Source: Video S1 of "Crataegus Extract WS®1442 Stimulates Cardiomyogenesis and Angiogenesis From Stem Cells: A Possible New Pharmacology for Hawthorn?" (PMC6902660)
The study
The authors test whether a hawthorn (Crataegus) leaf-and-flower extract, WS 1442, and fractions of it affect cardiac differentiation of mouse and human embryonic stem cells, and the behaviour of Sca-1+ progenitor cells from adult mouse hearts.

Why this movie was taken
It shows a live culture from the mouse differentiation assay. CGR8 mouse embryonic stem cells were plated on gelatin in 384-well plates (500 cells per well, day 0) and left to differentiate spontaneously without LIF. Extract was present from day 4 to day 6 (0.3 mg/ml according to the supplement; the main text mostly uses 0.25 mg/ml), and the culture was filmed on day 11. Single greyscale transmitted-light view with no fluorescent marker shown; whether these are wild-type or Myh6-GFP reporter cells is not stated. About 240 frames; frame interval, duration, magnification and scale are not given.

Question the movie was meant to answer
What do the cells in the treated culture look like and do on day 11, and does any activity differ between parts of the field?

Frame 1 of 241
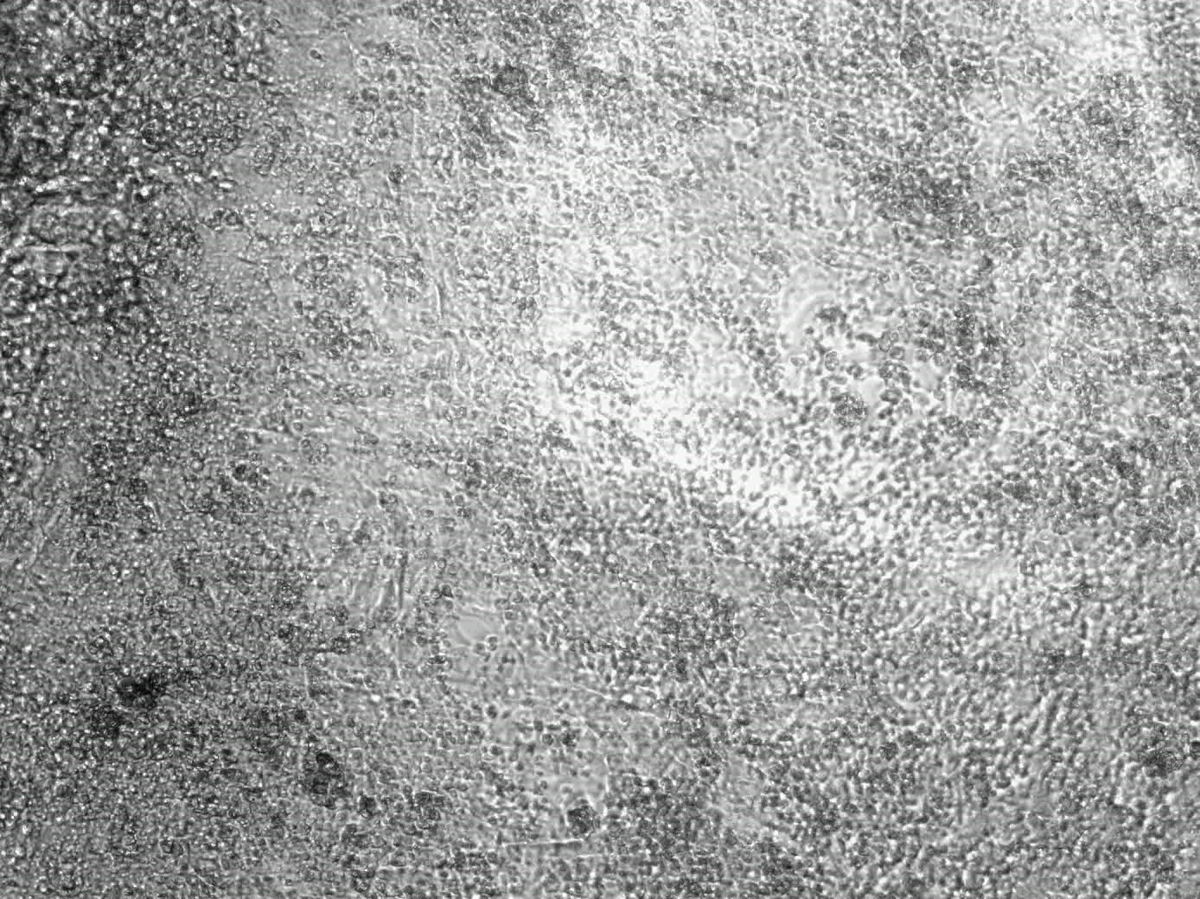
By day 11 the mouse embryonic stem cells have grown from a sparse seeding into a crowded, uneven tissue. Without LIF, the STAT3 signalling that helps sustain pluripotency falls away, and cells exit into mixed germ-layer fates. In other mouse ES cultures, some mesodermal cells become cardiac progenitors and then cardiomyocytes, which begin beating at around days 7 to 10. Spontaneous depolarisation opens calcium channels, released calcium drives the sarcomeres, and gap junctions spread the excitation, so coupled cells twitch together and tug on passive neighbours. The extract was present on days 4 to 6, roughly when mesoderm and cardiac progenitors are specified, so any effect seen now would reflect an earlier change in fate, survival or growth rather than acute stimulation.

Here, small rounded, refractile cells pack most of the field and appear piled into a thicker mass along one edge, while thinner, smoother areas between them hold elongated cells or fibres, perhaps stromal. Scattered dense clumps are probably dead cells or compact aggregates. Unlabelled transmitted light shows thickness and refraction, not identity, so no cell can be called a cardiomyocyte from this still. Rhythmic, locally coordinated shortening in later frames would be the functional evidence, and without an untreated culture it could not be credited to the extract.

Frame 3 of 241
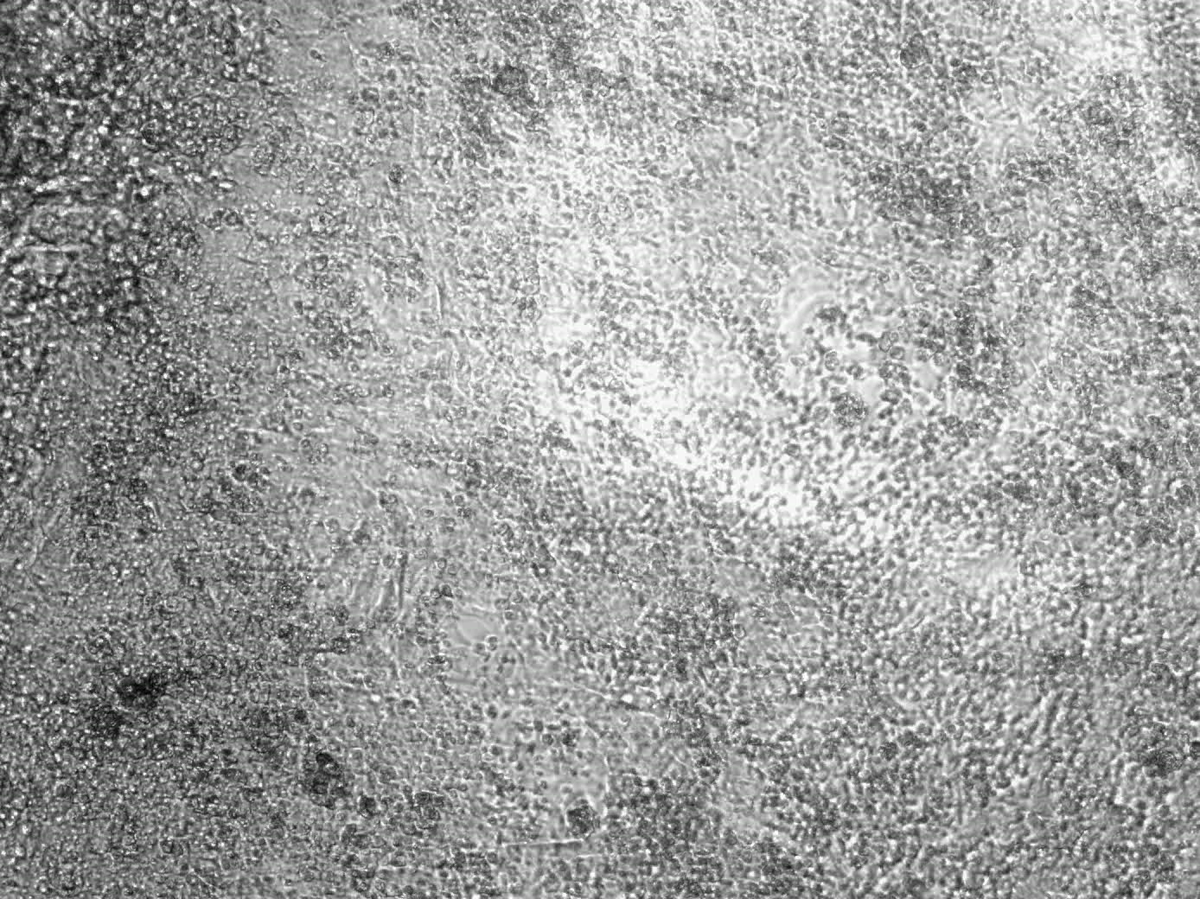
The tissue is essentially at rest across these three frames. The packed round cells, the dense clumps and the elongated cells in the thinner areas all keep their places and their neighbours, and no patch clearly shortens or pulls on the cells beside it. The faint differences in the thicker, crowded side of the culture are too small to tell the start of a twitch from a slight change in focus or image noise.

This stillness does not argue against cardiomyocytes. Beating ES-derived heart cells spend part of each cycle relaxed, when calcium has been pumped back into the sarcoplasmic reticulum or out of the cell and the sarcomeres are released until the next depolarisation. With the frame interval unknown, three frames may simply fall within such a pause. They do provide a resting baseline: a patch that later moves and returns to these positions would suggest contraction, whereas lasting displacement would suggest migration or drift.

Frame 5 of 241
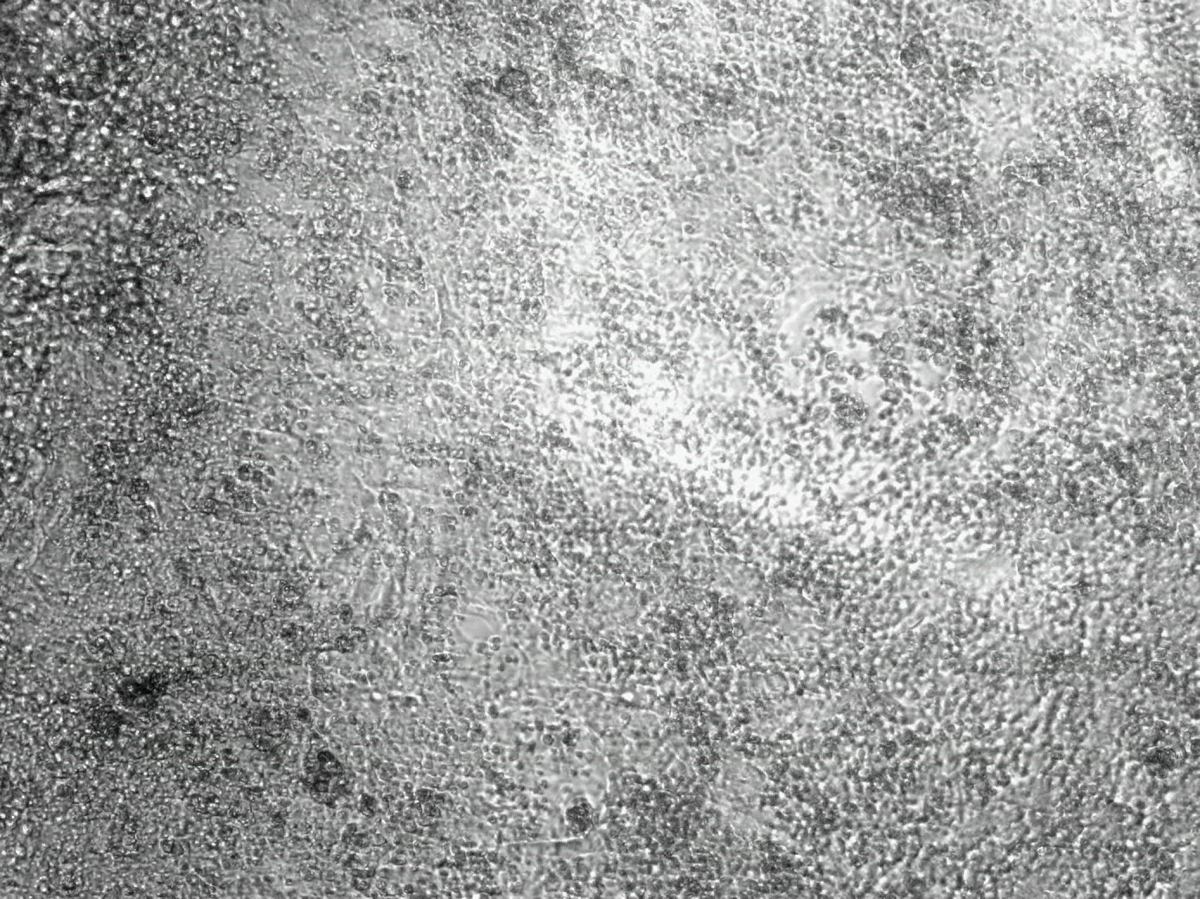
Nearly the whole culture has probably begun to contract together, after staying at rest through the first half of this interval. In a single frame step the dense round cell at the border of the thinner zone, the elongated cells and the piled-up mass at the thick edge all move toward the middle, while cells on the far side of the culture move the opposite way, back toward it. Borders closing in from both sides point to shortening between them, and drift of the dish or a uniform focus change explains this poorly. The large dense clump near the thick edge moves very little, and a patch of dark cells on the far side of the middle is almost still.

Such a sudden, shared movement is too fast for migration or growth. It fits coupled cardiomyocytes shortening as calcium rises and lets myosin pull on actin, dragging passive cells with them and tilting some out of focus. The moving area may therefore be larger than the muscle itself. Relaxation back to the resting positions, then repetition, has not yet been seen and is needed to call this a beat.

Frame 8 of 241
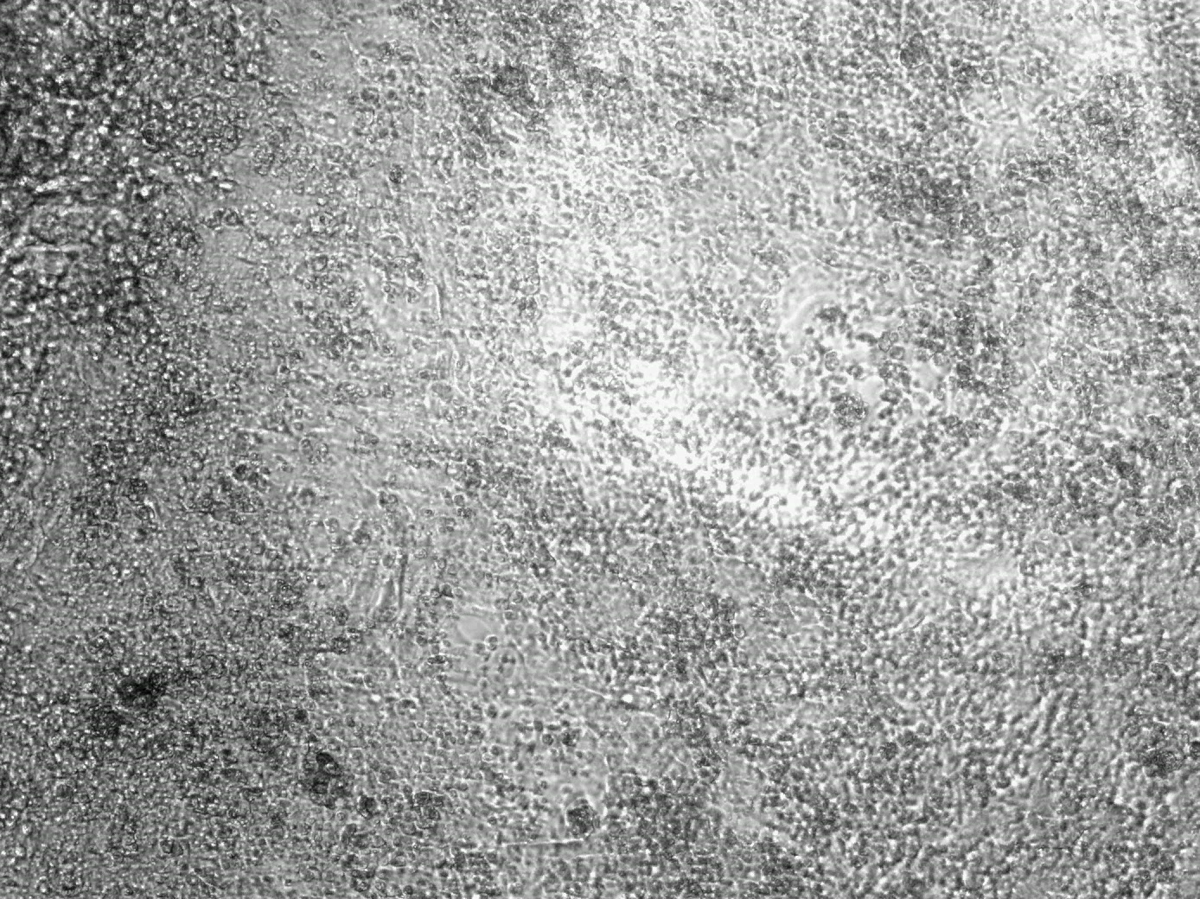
The contracted tissue is now relaxing. The dense round cell that had moved toward the middle shifts back toward the thick edge, and the elongated cells and smooth patch in the thinner area return the same way. Release is nearly complete within two frame steps and runs earlier on the far side: at frame 6 cells there have mostly let go, while the piled-up mass and thinner zone near the thick edge are still well displaced. By frame 8 the cells followed have regained their earlier places.

This reversal strengthens the case for a cardiomyocyte-like twitch, since migrating cells would not be expected to go back so quickly. As calcium is pumped into the sarcoplasmic reticulum or out of the cell, myosin would lose its hold on actin, and stretched matrix and passive neighbours would help pull the tissue outward again. The uneven release probably means that regions contract slightly out of step. One shortening and release does not establish a rhythm; that needs the same area to move again.

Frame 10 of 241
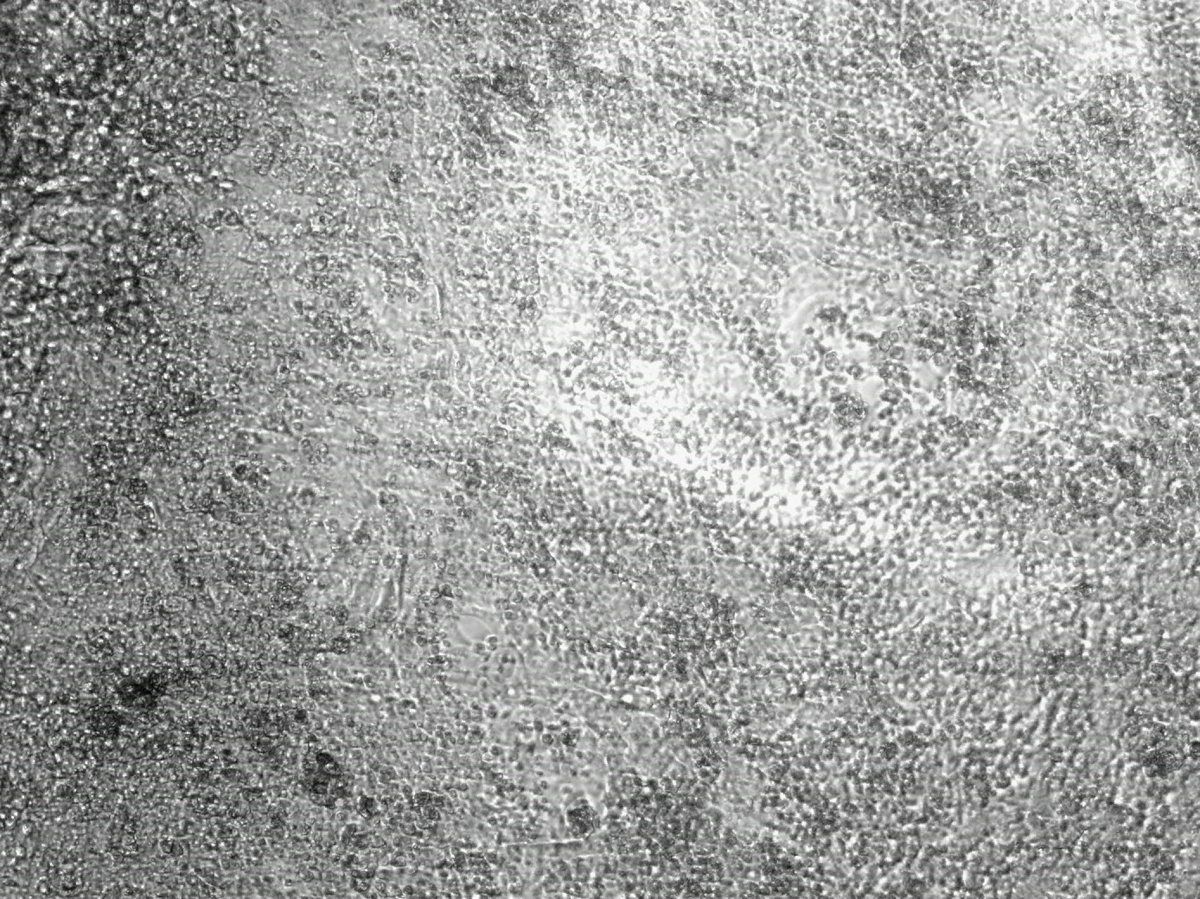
The tissue has come to rest, probably in the relaxed phase after the first twitch. Over these two frame steps, the dense round cell at the edge of the moving area, the elongated cells and the smooth patch in the thinner zone nearly hold their places. Any remaining creep toward the thick edge is about as small as the flicker between frames. No patch starts a new shortening.

A fast return followed by a near-stop is what relaxing heart muscle would do: once cytosolic calcium has fallen, few cross-bridges remain attached, and the tissue settles where the elastic pull of matrix and neighbouring cells balances. The quiet would then last until pacemaker-like cells, if present, drift back to threshold; in other ES-derived cardiomyocytes, the funny current and calcium cycling help set that delay. That mechanism is inferred here, and only a second shortening of the same area would show that the activity is rhythmic.

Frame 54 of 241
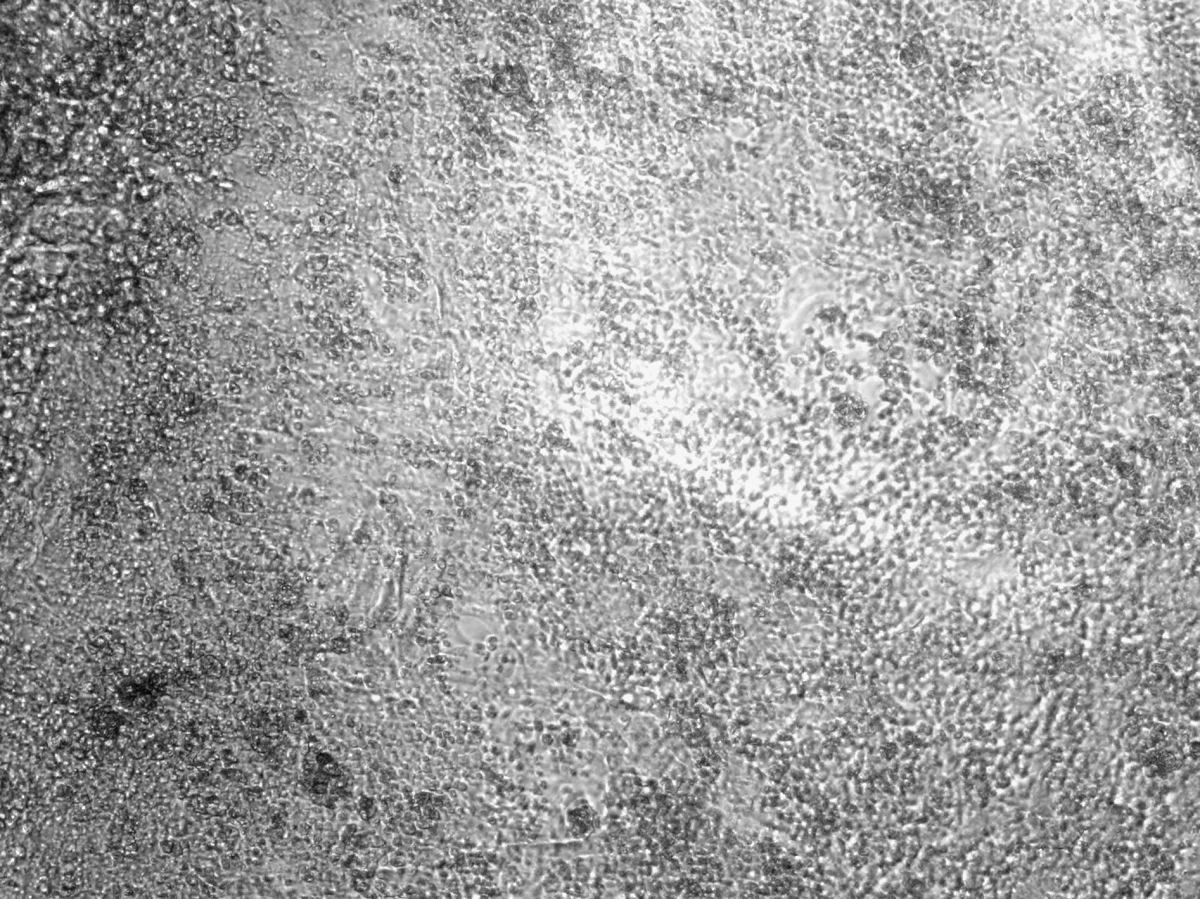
The tissue is now contracting repeatedly, which supplies the recurrence that earlier notes lacked. Five twitches follow, near frames 14, 23, 32, 40 and 48, so they come eight to nine frames apart. Each time, the dense round cell at the border of the thinner zone is pulled toward the middle and returns within two or three steps, and between twitches the culture is quiet, with cells back in the same places beside the same neighbours.

The frames also catch a direction. At frame 31 cells on the far side of the culture are already drawn in while the thinner zone and the piled-up mass still rest; those follow at frame 32. This fits excitation passing from cell to cell through gap junctions toward the thick edge, probably from pacemaker-like cells on the far side or beyond it. In other mouse stem-cell cardiomyocytes coupling is weak and conduction slow (PMC4585316). Spontaneously active smooth or skeletal muscle is a less likely alternative that unlabelled movement cannot exclude, and an extract effect still needs an untreated culture.

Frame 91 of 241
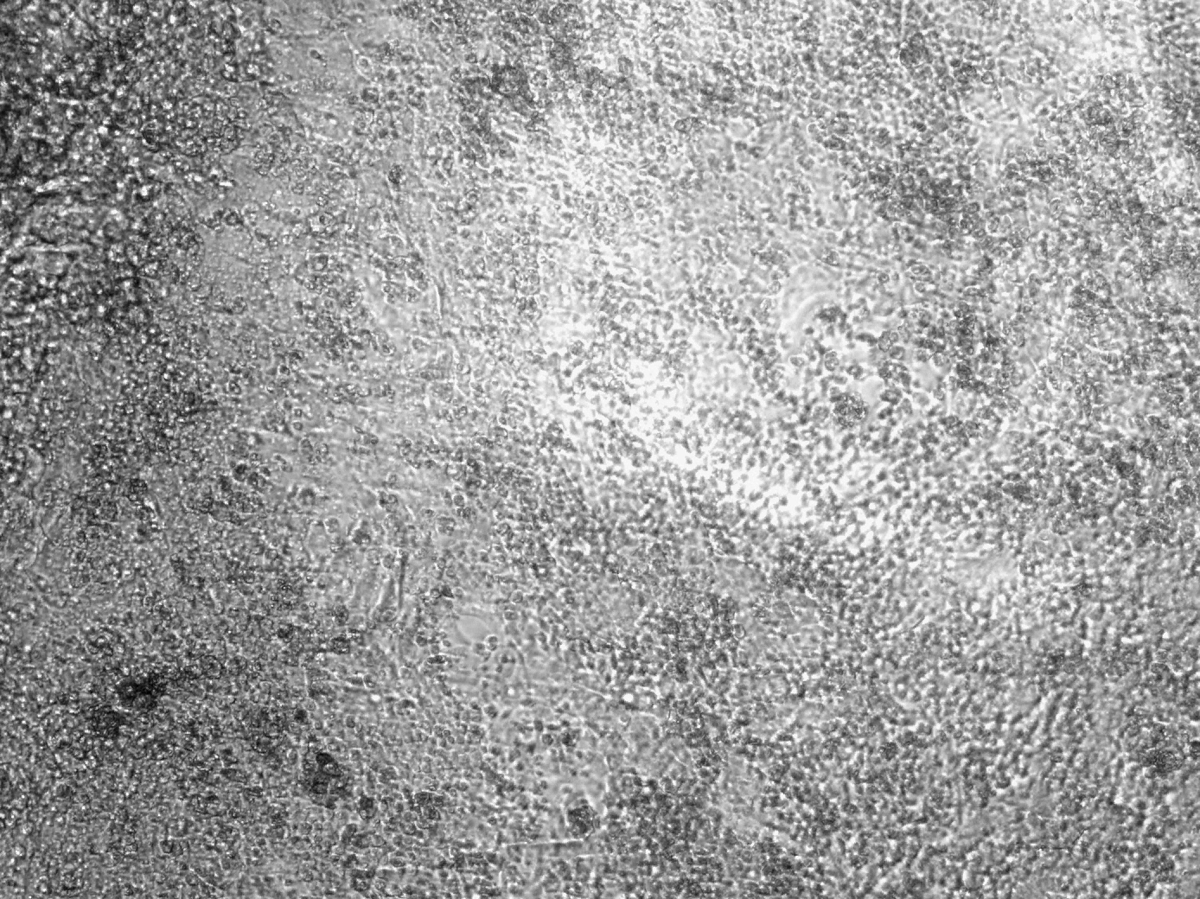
The contracting tissue is still cycling, and it returns to almost the same resting form each time. It twitches near frames 57, 65, 73 and 83. Cells in the thinner zone and in the piled-up mass shift together for a frame or two, then return almost at once. The first intervals are about eight frames, but the pause before frame 83 lasts a little over ten, so the drive is not perfectly even. One delayed beat could come from a slower drift to threshold in pacemaker-like cells.

At frames 56 and 64 the far side is again contracted first, and the thick edge follows one frame later, so the same part of the culture leads successive beats.

Repeated activity without lasting shortening suggests no contracture: calcium entering with each beat is probably matched by removal through SERCA and the sodium-calcium exchanger, with ATP detaching myosin each time. Cell junctions and matrix attachments appear to bear the repeated pull without visible tearing. Only the clump near the thick edge and the dark patch on the far side of the middle stay nearly still; they may hold non-cardiac cells, uncoupled cells, or tissue too stiff to move.

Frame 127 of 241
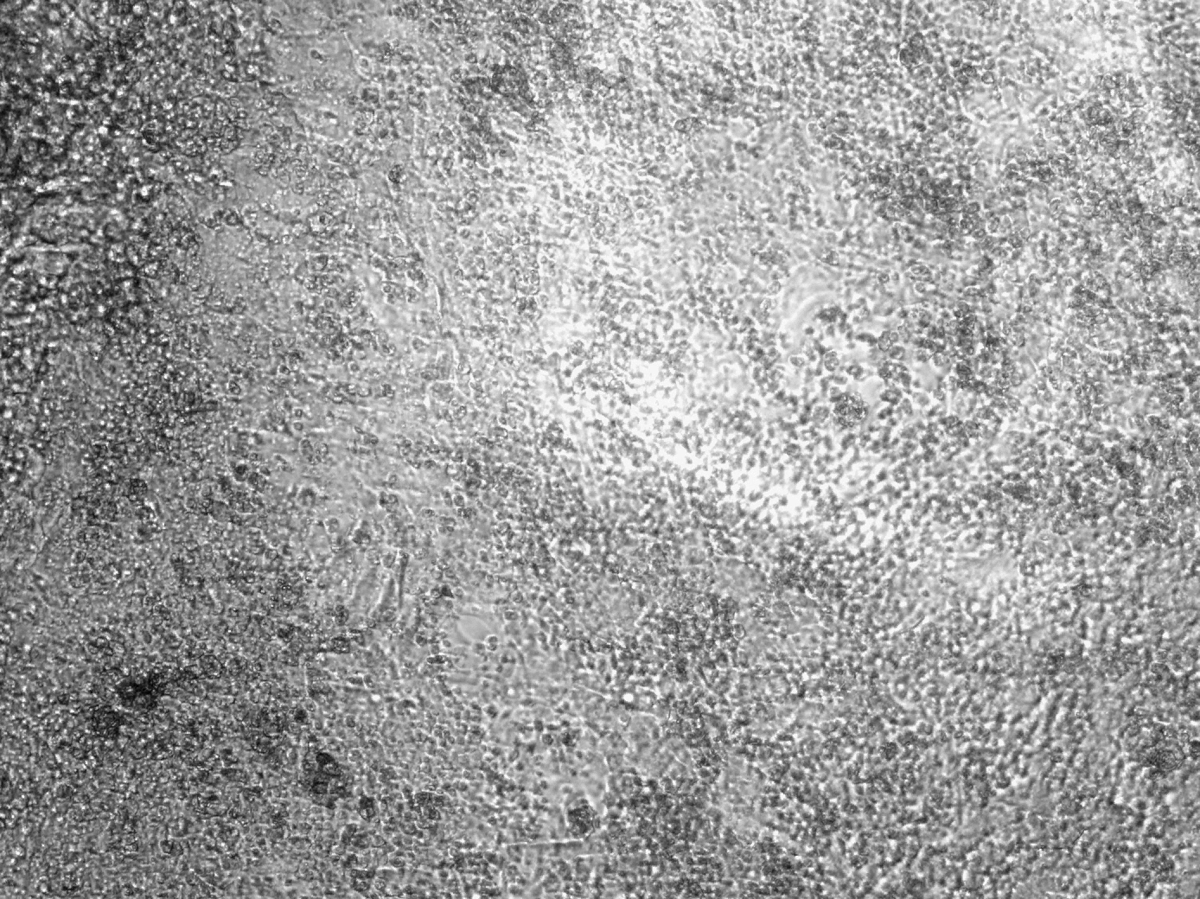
The contracting tissue keeps beating with little visible change in its resting form, so repeated shortening has not remodelled or detached it. Four twitches come near frames 92, 102, 111 and 120, about nine frames apart. In the last, cells in the thinner zone and the piled-up mass are pulled toward the middle within one frame step, remain partly displaced in the next frame, and are back one to two frames later. No further movement follows before frame 127, so the tissue stays relaxed for most of each cycle.

The fast onset and slightly slower return fit cardiomyocyte calcium handling: in other heart cells, calcium entry triggers rapid release from internal stores, whereas relaxation waits for calcium removal and cross-bridge detachment. The long quiet phase leaves time for stores to refill and for pacemaker-like cells to drift back to threshold.

At frame 101 the far side is contracted before the thick edge, as in earlier beats, which favours one leading site driving the whole sheet. The piled-up mass moves with every beat, although it may be pulled by neighbouring muscle rather than shortening itself.

